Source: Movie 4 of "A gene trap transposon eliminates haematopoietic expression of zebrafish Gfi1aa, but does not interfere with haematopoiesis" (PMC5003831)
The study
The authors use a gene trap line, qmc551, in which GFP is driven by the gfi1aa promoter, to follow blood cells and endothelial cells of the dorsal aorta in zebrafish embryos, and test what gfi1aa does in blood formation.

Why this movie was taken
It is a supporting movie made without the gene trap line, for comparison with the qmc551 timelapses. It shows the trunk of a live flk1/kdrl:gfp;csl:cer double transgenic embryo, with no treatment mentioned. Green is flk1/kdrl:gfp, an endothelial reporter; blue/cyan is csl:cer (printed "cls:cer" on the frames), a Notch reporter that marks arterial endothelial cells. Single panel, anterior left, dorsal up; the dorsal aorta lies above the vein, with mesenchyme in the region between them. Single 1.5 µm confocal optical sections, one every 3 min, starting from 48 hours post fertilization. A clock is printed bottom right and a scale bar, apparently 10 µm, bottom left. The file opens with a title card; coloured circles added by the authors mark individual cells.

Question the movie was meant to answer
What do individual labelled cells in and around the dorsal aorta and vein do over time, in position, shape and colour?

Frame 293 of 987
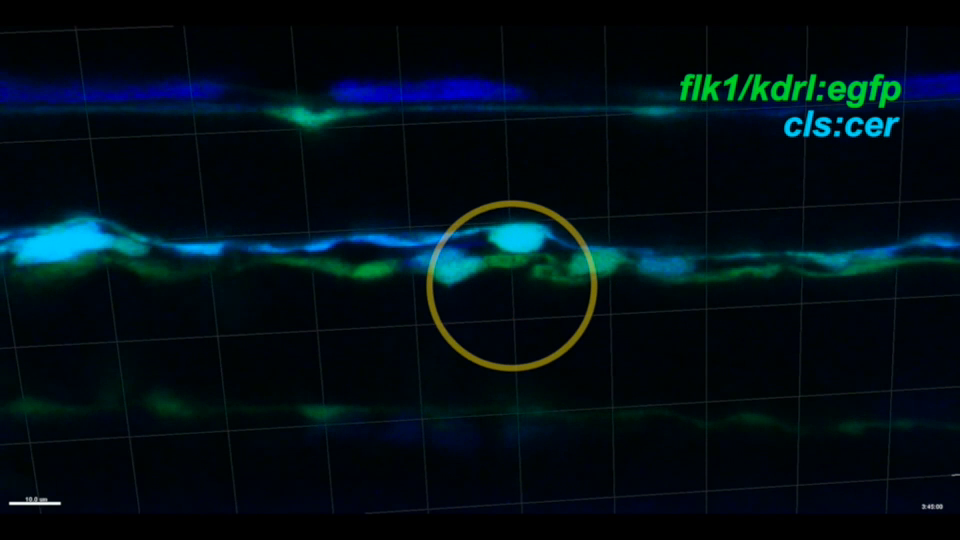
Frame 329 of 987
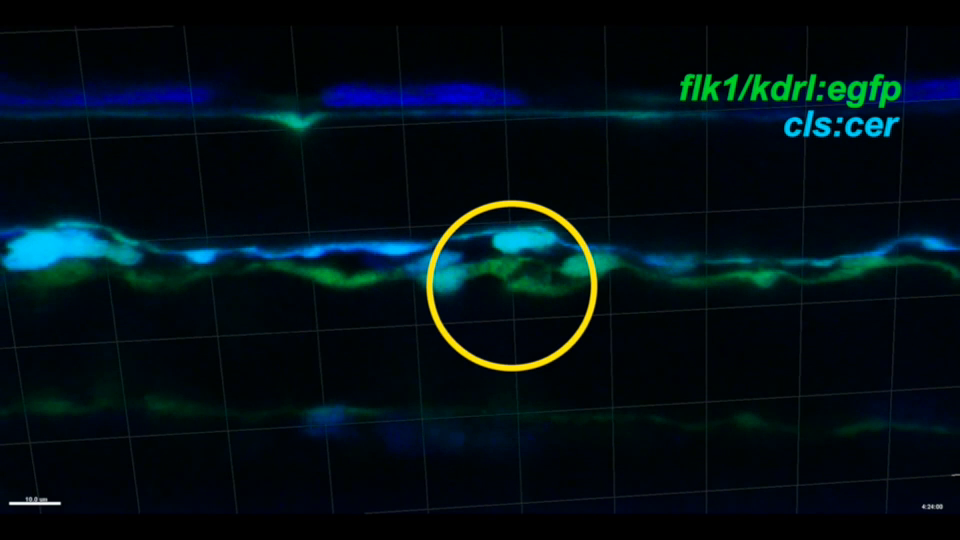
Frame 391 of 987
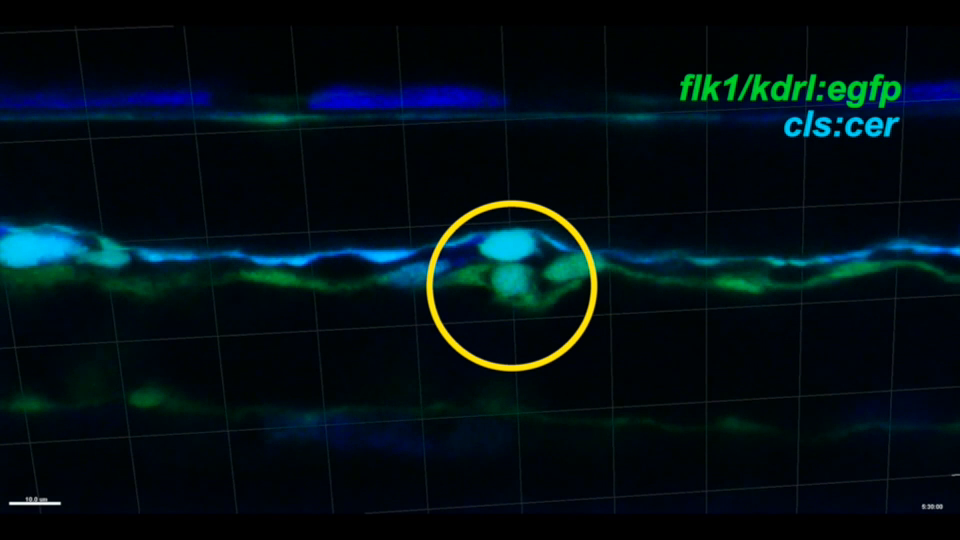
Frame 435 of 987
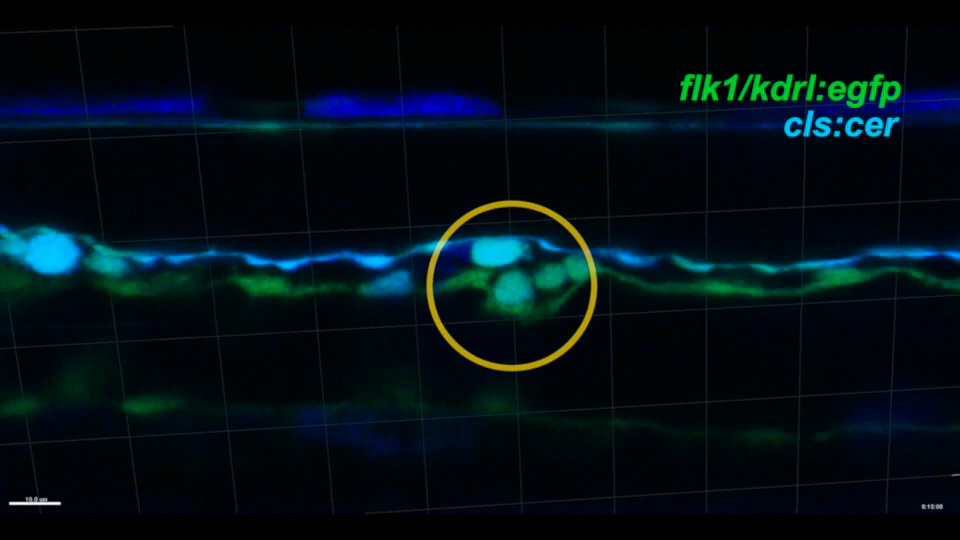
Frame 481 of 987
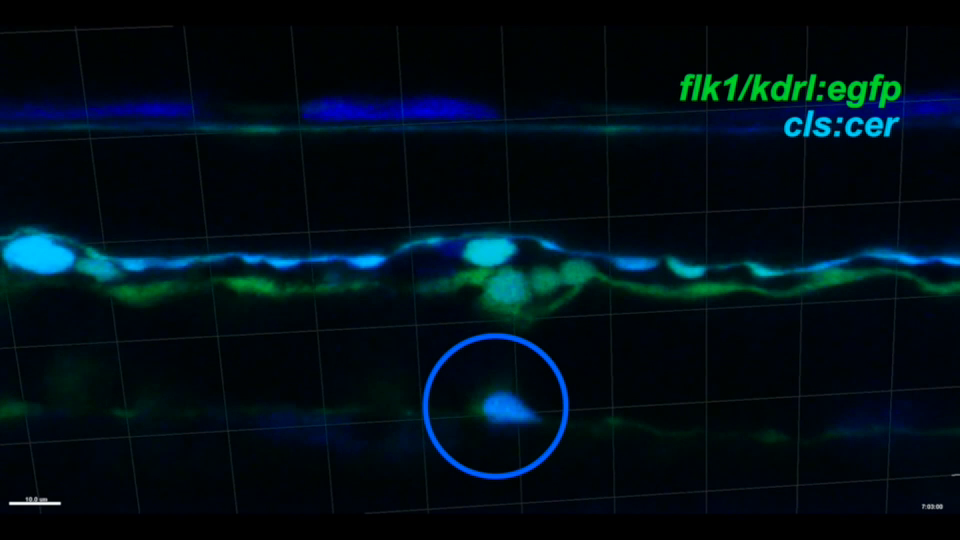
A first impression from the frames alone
Venous-side endothelium forms a pocket before its occupant arrives, then holds a dividing blood-precursor-like cell for about ten hours. Seen: kdrl:GFP-positive, Notch-reporter-low endothelium at the venous roof encloses a dark space before the double-positive cell crawls in at about 5 h. It then wraps that cell, contains its division, holds both daughters, and is empty and folded at the end. Known: in the zebrafish caudal haematopoietic tissue, endothelial cells remodel into a pocket around an arriving stem cell. Inference: a similar pocket, made by venous endothelium and prepared in advance, may act as a local niche beneath the aorta. The background describes only mesenchyme here.

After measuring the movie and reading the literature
Vein-wall pocket traps young blood cells
In one live zebrafish embryo, the vein wall just under the main artery forms a pocket that newly made blood cells occupy for about eleven hours, as the authors' own movie legend largely says, while the idea that the pocket was prepared in advance rests on one cavity seen for 30 to 40 minutes in one optical slice.

The tests that would show a niche prepared in advance, 3D imaging, a blood-precursor label and counts over many pockets, cannot be run here. What exists is one pocket in one embryo and one plane, and 0 of 4 other movie files repeat the sequence.

Blood stem cells in the zebrafish embryo leave the floor of the aorta, enter the tissue beneath, and cross into the vein. The first reader saw a vein-wall pocket form, receive a cell, hold it through division and end empty.

Much of the description holds. The wall looks vein-like: blue/green around the early cavity is 0.53-0.60, against 0.50-0.63 in seven of eight vein-floor frames and about 0.9 in the occupant, although my masks partly selected low-blue wall. A double-positive cell crawls in from the left at about 5 h, and the labelled area rises from 1.7 to 41 µm² (clock). Between 9:30 and 9:39 one cell becomes two with total area nearly unchanged. The site is occupied for about 10.8 hours.

The claim of advance preparation weakens under the same measurements. The cavity was detected in 10 of 16 kept frames in the half hour before entry, plus once at 4:15, and looked partly blocked at frames 349-351. Some double-positive signal was already inside my region before entry. Double-positive cells flanked the site from about 2.6 h, and similar loops appeared there in the first hour. The pocket is also shared: a bluer cell appears at 10:57 and leaves at 11:54. The final emptiness lasts only the last few minutes.

Movie 5 has a green-rimmed hole that stays empty. Movies 2B and 3B, one recording, show endothelium cupping a cell without an empty phase. Movie 6A shows cupping and empty holes in the tail.

The authors report the main event in the legend: cells trapped in a pocket formed by venous endothelial cells, later leaving. Fig. 1 does not show it; Fig. S2 images were not seen. Endothelial pockets are known in kidney and caudal niches (PMC9391045). The passages read do not mention division inside the pocket, dwell time or the empty phase.

Seen: a venous pocket that delays cells, with one probable division. Untested: cause, precursor identity and niche function. Preparation in advance is unlikely on this evidence (about 8%).

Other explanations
These concern what the pre-entry space is.

(1) A fold, small lumen or branch cut obliquely, later occupied. FOR: similar loops at the site at frames 79, 91 and 121; Movie 5's hole stays empty; green level in the pre-entry cavity, about 31-39, is far above the vein lumen, about 4, so it is shallow or overlain by wall. AGAINST: outside the authors' green circle, 89 of 90 strongly green-rimmed holes above 4 µm² lie at x 430-600, so such holes are not general along this roof; only 22 of those detections precede entry, and they are repeated frames, not separate holes. LIKELIHOOD about 47%.

(2) The wall responds to double-positive cells already touching it. FOR: neighbours from about 2.6 h. AGAINST: none in this plane. LIKELIHOOD about 35%.

(3) An unlabelled cell or a vacuole fills the space. FOR: no label would show it; holes in Movie 6A endothelium look similar. AGAINST: no displaced body is seen when the labelled cell enters. LIKELIHOOD about 10%.

(4) A niche prepared in advance. FOR: order of events in this plane, n = 1. AGAINST: short, interrupted lead; neighbour already there; 0 of 4 other files. LIKELIHOOD about 8%.

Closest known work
PMC5003831 (source, opened): same pocket, same venous wall, trapping and exit. Left over as not stated in the passages read: one probable division inside, about 10.8 h of site occupancy, and a cavity seen 30-40 min before entry.

PMC9391045 (Agarwala 2022, opened), the nearest other paper: blood stem/progenitor cells in endothelial pockets in the larval kidney, said to match the caudal tissue and mouse fetal liver (Tamplin 2015). Same: a cell wrapped by endothelium. Differs: cells arrive from circulation; pocket of about five endothelial cells plus a stromal cell; not the venous roof under the aorta.

PMC9524573 (opened by keyword; abstract): macrophages contacting nascent stem cells, followed by division or engulfment; relevant to the unlabelled-cell rival; no pocket in the passage returned.

Tamplin 2015 was not opened: title search did not return it and the id I tried was not in the collection. It is known here only through PMC9391045.

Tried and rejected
A hole detector over the whole roof gave a large false 'hole' at x about 240, 7.7-9 h: the authors' green circle, excluded. Blob counts failed because touching cells merge. The rim ratio of a check is partly circular because the mask selected low-blue pixels; it is kept only beside the images. Two clock crops missed the clock before a check. Near-repeated file frames occur, so times come from the clock and repeated detections are not independent. Searches for trunk or AGM pockets found no further paper in their returned openings; this is a limited search of open papers.

